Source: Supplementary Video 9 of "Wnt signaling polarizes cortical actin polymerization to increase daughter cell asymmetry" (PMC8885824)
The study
The authors film Q neuroblasts dividing in living, anaesthetised first-stage (L1) C. elegans larvae. The Q.p neuroblast (QR.p on the right side of the animal, QL.p on the left) normally gives an anterior and a posterior daughter of different sizes. They test what the actin cytoskeleton and its regulators do in this division.

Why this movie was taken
It shows a QR.p cell in a wve-1 conditional knockout, made by somatic CRISPR-Cas9. wve-1 encodes a subunit of the WAVE complex, which activates the actin nucleator Arp2/3. Green is GFP::moesinABD, a marker of F-actin. Magenta is mCherry; in this study it tags histone (chromosomes) and the plasma membrane, but the movie legend does not state it. Single panel, spinning-disk confocal, 100x objective, one frame every 30 s, printed clock from 0.0 to 18.0 min. No scale bar is visible in the frames supplied, and the anterior side is not labelled. Neighbouring cells may also carry the markers.

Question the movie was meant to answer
When WAVE is disrupted, where is F-actin in the cell during division, and how do the sizes of the two daughters compare?

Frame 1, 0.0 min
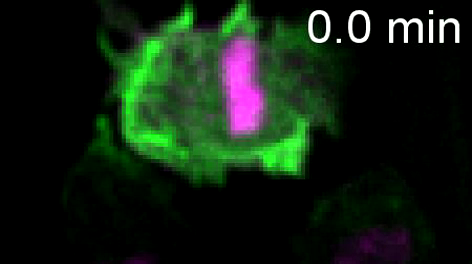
The QR.p neuroblast is in metaphase: its condensed chromosomes form a compact plate, seen edge-on (the mCherry signal here fits tagged histone), lying across the cell's longer axis. The spindle itself is unlabelled, but it should run perpendicular to the plate, so the cell is set to split into one daughter on each side.

In normal larvae, Q.p makes a larger anterior daughter that goes on to produce neurons and a smaller posterior daughter that dies. Earlier work links this inequality to a posteriorly displaced spindle, which shifts the cleavage plane. The actomyosin cortex beneath the membrane gives the cell its shape and later builds the contractile ring. WAVE activates Arp2/3 to nucleate branched actin, so losing WVE-1 tests whether that network helps make the daughters unequal. Some WVE-1 may persist after somatic knockout; the frame cannot tell us.

F-actin is still abundant and cortical, but uneven: moesinABD marks a strong band around one pole and along one flank, a dense patch near the opposite pole, and short projections, while the rest of that opposite pole is faint. That faintness could partly reflect the focal plane. No furrow has formed, and without a marked anterior, neither pole can yet be assigned a fate.

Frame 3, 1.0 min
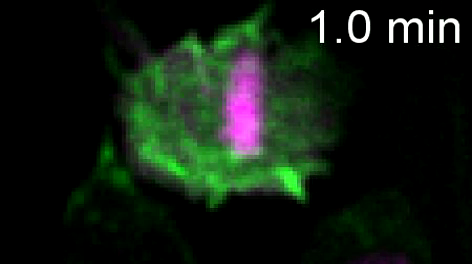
The neuroblast is still in metaphase: its chromosomes stay in a single, slightly slimmer plate with no gap between sister sets, so anaphase has not begun. Sister chromatids are presumably still held together by cohesin until the spindle checkpoint is satisfied.

The cortex, by contrast, remodels within a minute. The continuous F-actin band around one pole has already weakened by 0.5 min and is now broken into dimmer patches and short bundles, while the dense patch near the opposite pole persists at 0.5 min, then shrinks to a narrow spike. Short projections along both flanks also change shape. This probably reflects rapid filament turnover, with mitotic cortex reorganisation as one possible driver. Formins could supply unbranched filaments if Arp2/3 activity is reduced, but moesinABD does not distinguish filament types. A small focal shift could also produce the meshlike F-actin now seen across the cell, by bringing the cortical surface into view. The early polar band is therefore not yet good evidence of stable polarity.

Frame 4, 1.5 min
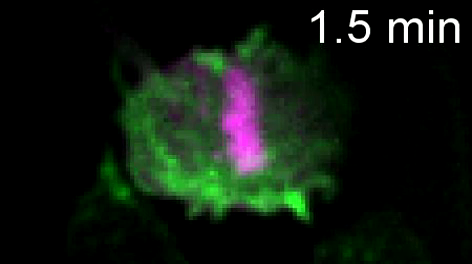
The neuroblast is still held in metaphase: its chromosomes form one unsplit plate, so cohesion has not visibly been released. The plate now tilts by a few degrees relative to the cell. Spindle rocking, as astral microtubules pull unevenly on the cortex, could do this, but one 30 s step cannot separate it from the cell rolling slightly. The plate's sideways shift, by contrast, is shared by the cell and its neighbour, so it is not spindle displacement.

Cortical F-actin keeps remodelling. Along one flank, the separate bundles now read as a more continuous moesinABD-rich band, running from the initially actin-rich pole past the plate's end to the bright spike, which persists. The opposite pole stays faint. New assembly or bundling of filaments could join these patches, though a focal change could also reveal more of the cortex. The band follows the flank rather than encircling the equator, and the surface has not indented, so it is not evidence of a contractile ring.

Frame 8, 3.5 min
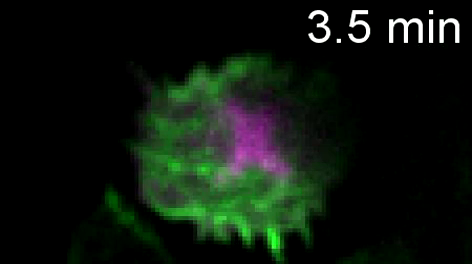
The neuroblast is probably entering anaphase. Its chromosome plate stays single through 2.0 min, broadens at one end by 2.5 min, shortens and tilts by 3.0 min, and now splays at both ends while still joined in the middle. Sister sets beginning to part after cohesin cleavage would look like this, but a plate turning out of focus could mimic it, and its signal is dimmer. A clear gap between two sets would settle it.

The cortex keeps turning over: the band at the actin-rich pole sharpens at 2.0 min, then breaks up, and the spike I called persistent fades before new, longer ones appear at 3.0 min. These finger-like projections suggest that parallel-bundle assembly, perhaps by formins or Ena, continues despite WVE-1 loss. The mesh across the cell may be cortical surface in focus. The far pole stays F-actin-poor, so that broad bias outlasts individual patches, though focal tilt could contribute. No furrow has formed.

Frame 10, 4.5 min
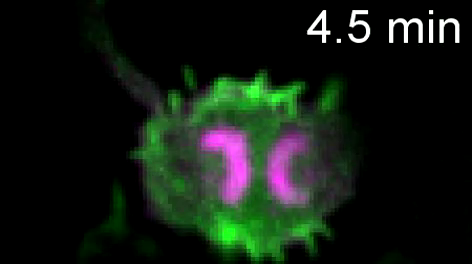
The neuroblast is in anaphase, confirming the earlier reading: the sister sets remain joined at their middles at 4.0 min and are fully parted by 4.5 min. Each forms an arc opening toward its own pole, as expected if spindle microtubules draw the sets apart and their edges wrap around the centrosomes. The gap between them lies near the middle of the visible cell, so the spindle shows no strong displacement, though the faint far edge limits that estimate.

F-actin is strong along one flank at 4.0 min, then on both flanks beside the chromosome gap at 4.5 min, in broad, spiky patches. This could be early equatorial recruitment through RhoA and formin, but the chromosomes also sharpened, so a more central focal plane may contribute. That same shift fits the loss of the mesh as cortical surface leaving focus. The far pole remains F-actin-poor, and no furrow has formed.

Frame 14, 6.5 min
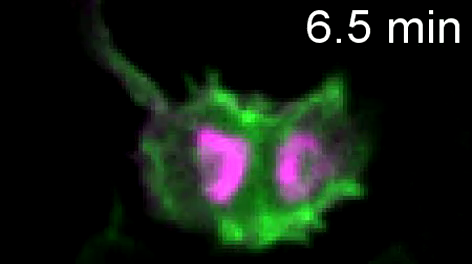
The neuroblast has begun cytokinesis. The spindle is probably elongating (anaphase B), since the gap between sister chromosome sets widens mainly because the set nearer the F-actin-poor pole moves outward, while the other stays almost still. The cortex then indents on one flank between them: shallow at 5.5 min, a clear V lined by F-actin at 6.5 min. The opposite flank stays F-actin-rich but barely indents, so the furrow looks one-sided in this plane. Uneven ring contraction or attachment to neighbouring tissue could cause this.

This supports the earlier guess of equatorial recruitment, probably RhoA driving formin and myosin II, and shows that furrowing can start in this wve-1 knockout cell. The F-actin streak between the sets at 6.0 min may be the ring's edge seen obliquely.

The furrow sits near the cell's middle, though the far edge remains faint. F-actin now lines that half's shoulders, but its chromosomes dimmed and recovered over the last minute, so focus may contribute. Final daughter sizes cannot yet be judged.

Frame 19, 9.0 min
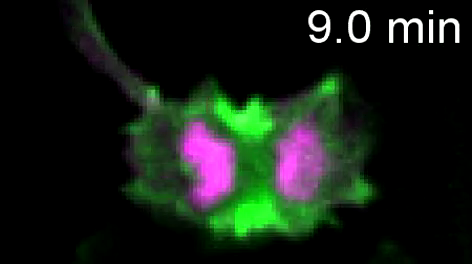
The neuroblast is gathering its F-actin at the equator, probably building and compacting the contractile ring. The broad band on the barely indented flank condenses from 8.0 min, and the opposite furrow's F-actin thickens into a bright mass. By 9.0 min two compact masses face each other between the chromosome sets, as expected of a ring cut in cross-section. Their inner edges have moved closer, but the outer surface still shows little indentation on the first flank. Constriction is therefore only partial, and ruffled or protruding cortex may add to the signal. This focusing happens despite WVE-1 disruption, consistent with formin-built filaments and myosin II.

The spindle probably keeps elongating: the set nearer the initially actin-rich pole now moves outward, with that pole bulging too, while its sister barely moves. Both poles are now F-actin-poor relative to the equator, so the early polar bias has largely faded. The other half's dimming and recovery track its chromosomes, suggesting a focal change. The ring leaves two similar-sized halves in this plane, a provisional hint of near-equal division.

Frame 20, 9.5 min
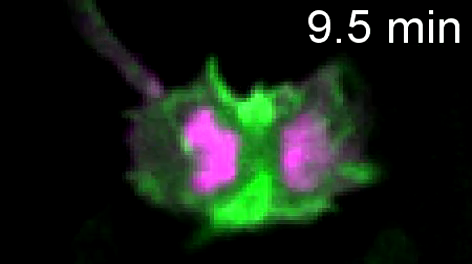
The neuroblast's contractile ring is closing further, and most of this step comes from the flank that had lagged. The F-actin mass there sharpens into a wedge pointing inward between the chromosome sets, while the mass in the open furrow rounds up. The gap between their inner edges narrows by roughly a fifth in 30 s. The whole cell also shifts, but that cannot bring the two masses together. Myosin II pulling on ring filaments probably drives this. The lagging flank's outer surface remains nearly flat, perhaps because the furrow walls are pressed together or cortical F-actin fills the notch.

The chromosome sets hold their spacing, so spindle elongation has paused or ended. One set looks paler and more diffuse, which could be early decondensation, but its sister stays compact, so defocus is equally likely. A thin F-actin spike lengthens from a furrow shoulder, so finger-like protrusion continues despite WVE-1 disruption. The cleavage plane still lies near mid-cell.

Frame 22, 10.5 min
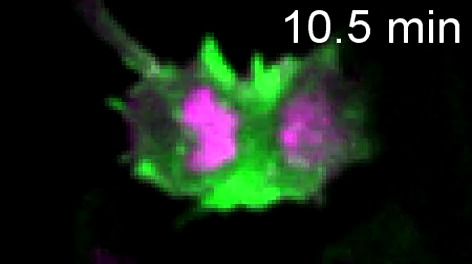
The neuroblast's ring makes little clear progress over this minute; the equatorial F-actin is rearranged instead. The wedge on the lagging flank breaks into patches by 10.0 min, then merges into a broad mass whose inner tip has drawn back. With the facing masses no closer than at 9.5 min, the narrowing I credited to ring closure was probably partly filament turnover. Weaker F-actin still fills the space between them, perhaps the ring's near or far side seen out of focus.

In the open furrow, F-actin now favours its two shoulders, which carry thicker spikes, while the floor dims without clearly deepening. New projections and patches also appear at the initially actin-rich pole, so the cortex still assembles F-actin outside the ring despite WVE-1 disruption.

The chromosome sets keep their spacing. The paler set fades and spreads further, but its half's outer cortex fades too, making tilt out of focus likelier than decondensation in one sister alone. That half's size is therefore less certain.

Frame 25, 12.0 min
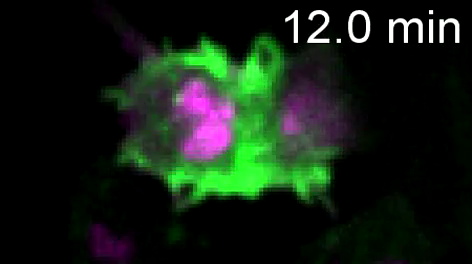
The neuroblast is probably still in late cytokinesis, with no clear sign that its daughters have separated. In the open furrow, F-actin spreads across the floor to join both shoulders into a continuous V by 11.5 min, then partly separates again by 12.0 min. A weaker F-actin strand links this furrow to the opposite mass at 11.5 min and turns patchy as that mass sends a narrower wedge inward. The strand could be ring material seen obliquely or cortex along the forming boundary. The wedge brings the bright masses about a quarter closer than at 10.5 min, but this only regains the spacing briefly reached at 9.5 min, so turnover, rather than steady constriction, explains most of the change.

Outside the ring, F-actin strengthens along the initially actin-rich half, and one furrow shoulder carries a small loop, probably a ruffle or curled projection. The compact chromosome set becomes lobed, perhaps as decondensation begins. Its sister and the surrounding cortex keep fading, consistent with defocus, so comparing daughter sizes remains unsafe.

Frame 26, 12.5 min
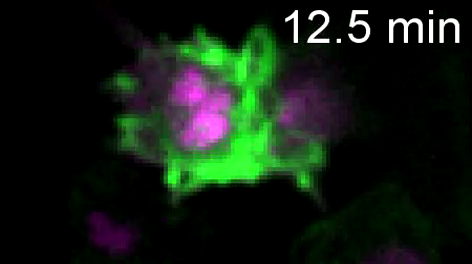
The neuroblast is drawing a more continuous F-actin boundary between its two halves, suggesting that cytokinesis has advanced. The weak, patchy F-actin between the facing masses is replaced by a narrow, brighter strand running from the open furrow into the opposite wedge, with a dark gap between it and each chromosome set. This could be cortex along two closely apposed daughter membranes, or a ring seen obliquely. A focal change could sharpen it too, and one frame cannot show that the daughters have separated.

The furrow's two shoulders have drawn together and the notch is narrower, while the shoulder's loop has lengthened. The opposite flank now arches slightly inward between its corner spikes, a little more than the shift shared with the neighbouring nucleus explains, so it may finally be indenting. The lobed chromosome set dims and looks less compact, consistent with early decondensation. Its sister's half stays too faint to compare daughter sizes.

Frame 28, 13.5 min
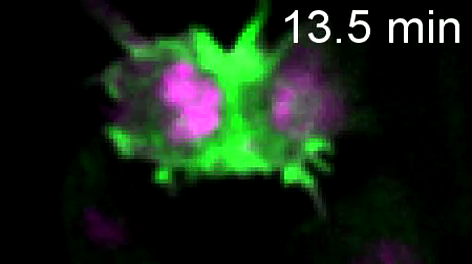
The neuroblast is consolidating F-actin along the boundary between its halves, but not steadily. The strand dims at 13.0 min while F-actin fills one furrow shoulder, replacing its loop. By 13.5 min F-actin joins both shoulders across the furrow floor and runs through the strand to the opposite mass. Its return in nearly the same place suggests a maintained division plane, either apposed daughter cortices or an obliquely seen ring. The notch has not clearly deepened, and the opposite flank flattens again, so the slight indentation I noted there was not sustained; abscission cannot be judged.

The chromosome sets, whose spacing barely changed from 9.0 to 11.5 min, sit about a tenth farther apart than at 12.5 min, because the compact set moves outward while its sister hardly shifts. Late midzone extension or daughters pulling apart could do this. The compact set also brightens again, so its earlier dimming was weak evidence for decondensation. Its sister becomes clearer, with a pale centre that may reflect nuclear reformation or overlying cortex. New short projections on that half and a longer shoulder spike show continuing F-actin assembly despite WVE-1 disruption. With both halves better outlined, they look similar in this plane, though one far edge remains faint.

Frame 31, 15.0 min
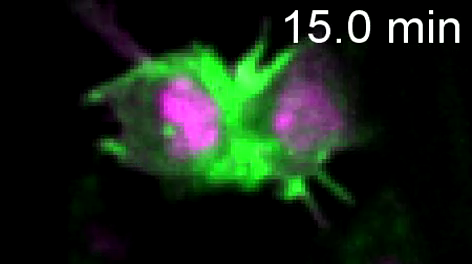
The daughters appear to be rebuilding interphase nuclei while F-actin marks the boundary between them. The paler sister set becomes a fuller, rounded nucleus as its hollow-looking centre fills, supporting my tentative reading of nuclear reformation, though focus may contribute. The other set smooths into a brighter, still uneven oval. A small F-actin spot recurs beside its pole-facing notch. It could be actin near the centrosome or overlying cortex.

The open furrow deepens relative to both nuclei by 15.0 min, mainly in the last 30 s, with ring contraction or shoulder protrusion possible. The strand fades midway at 14.5 min and partly returns, so abscission still cannot be judged.

At the initially actin-rich pole, short patches give way to two outward projections, and spikes on the other half and a furrow shoulder lengthen. Finger-like protrusion thus continues despite WVE-1 disruption. The nuclei look comparable in size, fitting similar-sized daughters, but the paler daughter's far edge remains uncertain.

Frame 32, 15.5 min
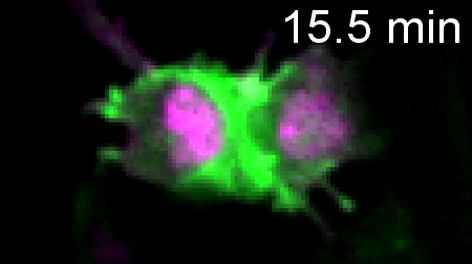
The daughters now share a continuous F-actin boundary: moesinABD fills the midway break seen at 14.5-15.0 min, linking the two flank masses. On the lagging flank, that mass separates into two arms with a dimmer cleft between them, one along each daughter's side. This fits two daughter cortices meeting at the middle and diverging near the surface, although the outer outline there still barely indents and abscission remains unresolved.

F-actin also fills the open furrow, leaving its outer edge nearly flat. The deepening I noted at 15.0 min therefore probably reflected protruding shoulders rather than lasting ring contraction, though a focal shift may contribute.

The projections keep remodelling: a shoulder spike shrinks, one at the initially actin-rich pole becomes a compact clump, and one on the paler half gains an F-actin-rich tip. The spot beside the nuclear notch disappears, weakening the centrosome interpretation. Both nuclei keep their spacing and similar sizes.

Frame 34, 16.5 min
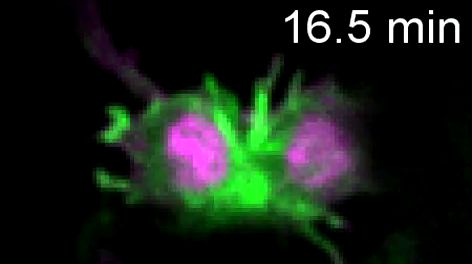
The daughters are opening the furrow between them again, and their F-actin now follows each side more distinctly. The furrow's fill parts into a V by 16.0 min; by 16.5 min a deep, dim wedge separates one F-actin arm along the brighter nucleus from another that continues into an outward spike. The infill at 15.5 min was therefore transient. Local filament loss and separating daughter cortices could both contribute, but spike growth exaggerates the depth. The arms still converge on the opposite F-actin mass through a thinner midpoint, so abscission remains unproven.

On the lagging flank, the cleft I read as diverging cortices persists briefly, then disappears as its arms merge into one rounded mass, weakening that interpretation.

Both nuclei move together and keep their spacing, so this is not renewed spindle elongation. They look similarly rounded and comparable in size, consistent with near-equal daughters, though the paler daughter's far cortex remains faint. Long finger-like projections around the furrow show that protrusion continues despite WVE-1 disruption.

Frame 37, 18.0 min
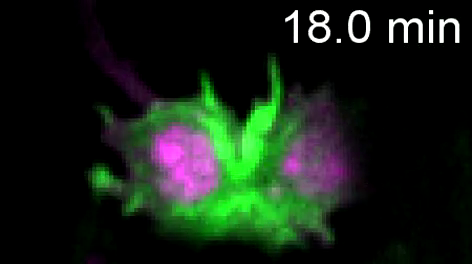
The daughters keep the furrow between them open rather than driving it deeper. Its F-actin-rich walls thicken into a sharp V whose vertex reaches slightly farther between the nuclei, and the cleft stays open through 18.0 min, unlike earlier openings, but the open space is no deeper than at 16.5 min. Each wall now probably follows one daughter's cortex. On the lagging flank, the rounded mass breaks into patches, briefly shows a cleft at 17.5 min, then becomes a broad arch without a lasting outer indentation. Only weaker F-actin bridges the V and this arch, and the equator is still about two-thirds as wide as at 4.5 min, so cytokinesis is incomplete in this plane.

The nuclei sit slightly farther apart, mainly because the brighter one moves outward. The paler nucleus fades around a persistent dense spot, probably through defocus. At its daughter's corner, a spike becomes an F-actin clump and disappears within a minute, while a long shoulder spike remains.

In this wve-1 knockout cell, F-actin thus still concentrates at the division plane and builds protrusions. The halves differ in area by at most about 1.3-fold, against roughly 2.5- to 3.6-fold in the study's two control QR.p movies, consistent with WAVE promoting size asymmetry. One cell in one plane, with a faint far edge and unconfirmed WVE-1 loss, cannot establish that.

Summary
This Q.p-lineage neuroblast divides by pairing a spindle, which separates chromosomes, with an actomyosin cortex that should cleave between them. At metaphase (0.0 min) F-actin is patchy and richer around one pole and flank. The band at that pole loses nearly half its brightness within 0.5 min, and the remaining difference between poles is gone by 6.5 min. Sister sets begin to part around 3.5 min and are clearly separated by 4.5 min, when F-actin is strong on both flanks. A furrow indents one flank from 5.5 to 6.5 min, and by 9.0 min F-actin masses face each other across the equator, fitting a ring in cross-section, probably driven by formin filaments and myosin II. Ingression then stalls and fluctuates: F-actin repeatedly fills and clears the furrow, and a strand links both sides by 12.5-13.5 min. Chromosome spacing, steady from 9.0 to 11.5 min, grows again to 18.0 min, while the sets round into probable daughter nuclei by about 15.0 min. At 18.0 min one V-shaped cleft has F-actin along both walls, but the equator is still about two-thirds of its 4.5 min width and abscission is not shown. Spiky projections form throughout.

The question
Largely answered for this cell. In this wve-1 knockout cell F-actin is cortical and uneven at metaphase (0.0 min), on both flanks beside the parting chromosomes (4.5 min), then concentrated at the division plane (9.0-18.0 min), with spikes elsewhere. Neither pole keeps a strong band. In the study's control QR.p movie, by contrast, a strong anterior band lasts from metaphase into the larger anterior daughter. If the initially actin-rich pole here is also anterior, WAVE loss may leave that band unstable. The two halves look near-equal: their areas differ by about 1.0- to 1.3-fold, depending on where the boundary is drawn, against roughly 2.5- and 3.6-fold in two control QR.p movies. One faint outer edge, a single plane, unmarked anterior and one cell prevent a firm conclusion about WAVE's role.

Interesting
1. Furrowing is slow and one-sided. In the controls the cell is pinched to a narrow neck or divided within about 6 min of anaphase; here the equator is still broad 13.5 min after it. One flank also led in a control, but the other soon followed. Ring tension may be uneven, neighbouring tissue may anchor the flat flank, or imaging stress may slow this cell. I am confident of the delay and asymmetry in this plane, but not of their cause. Z-stacks of several knockout cells with tagged myosin II and anillin, or laser cuts at the flat flank, would test this.

2. Finger-like F-actin projections persist through division, growing long beside the furrow (13.5, 18.0 min), and are more numerous than on the control QR.p. Ena or formins could build them: in mouse fibroblasts, removing Arp2/3 raises FMNL formins and filopodia [PMC7882613]. But worm growth cones need Arp2/3 to start filopodia normally [PMC2762468], so residual WVE-1 or another Arp2/3 activator could contribute. The projections are certain; their makers are not. Combining knockouts with depletion of UNC-34/Ena, CYK-1 or Arp2/3 would test this.

3. A thin process reaches the initially actin-rich pole, faint at first and clear from 4.5 min; by 14.5-16.5 min its F-actin signal has fallen while mCherry remains. It could be a retained migratory process inherited by one daughter, or a neighbour's extension. I am unsure. Single-cell membrane labelling in three dimensions, before and after division, would show its owner.

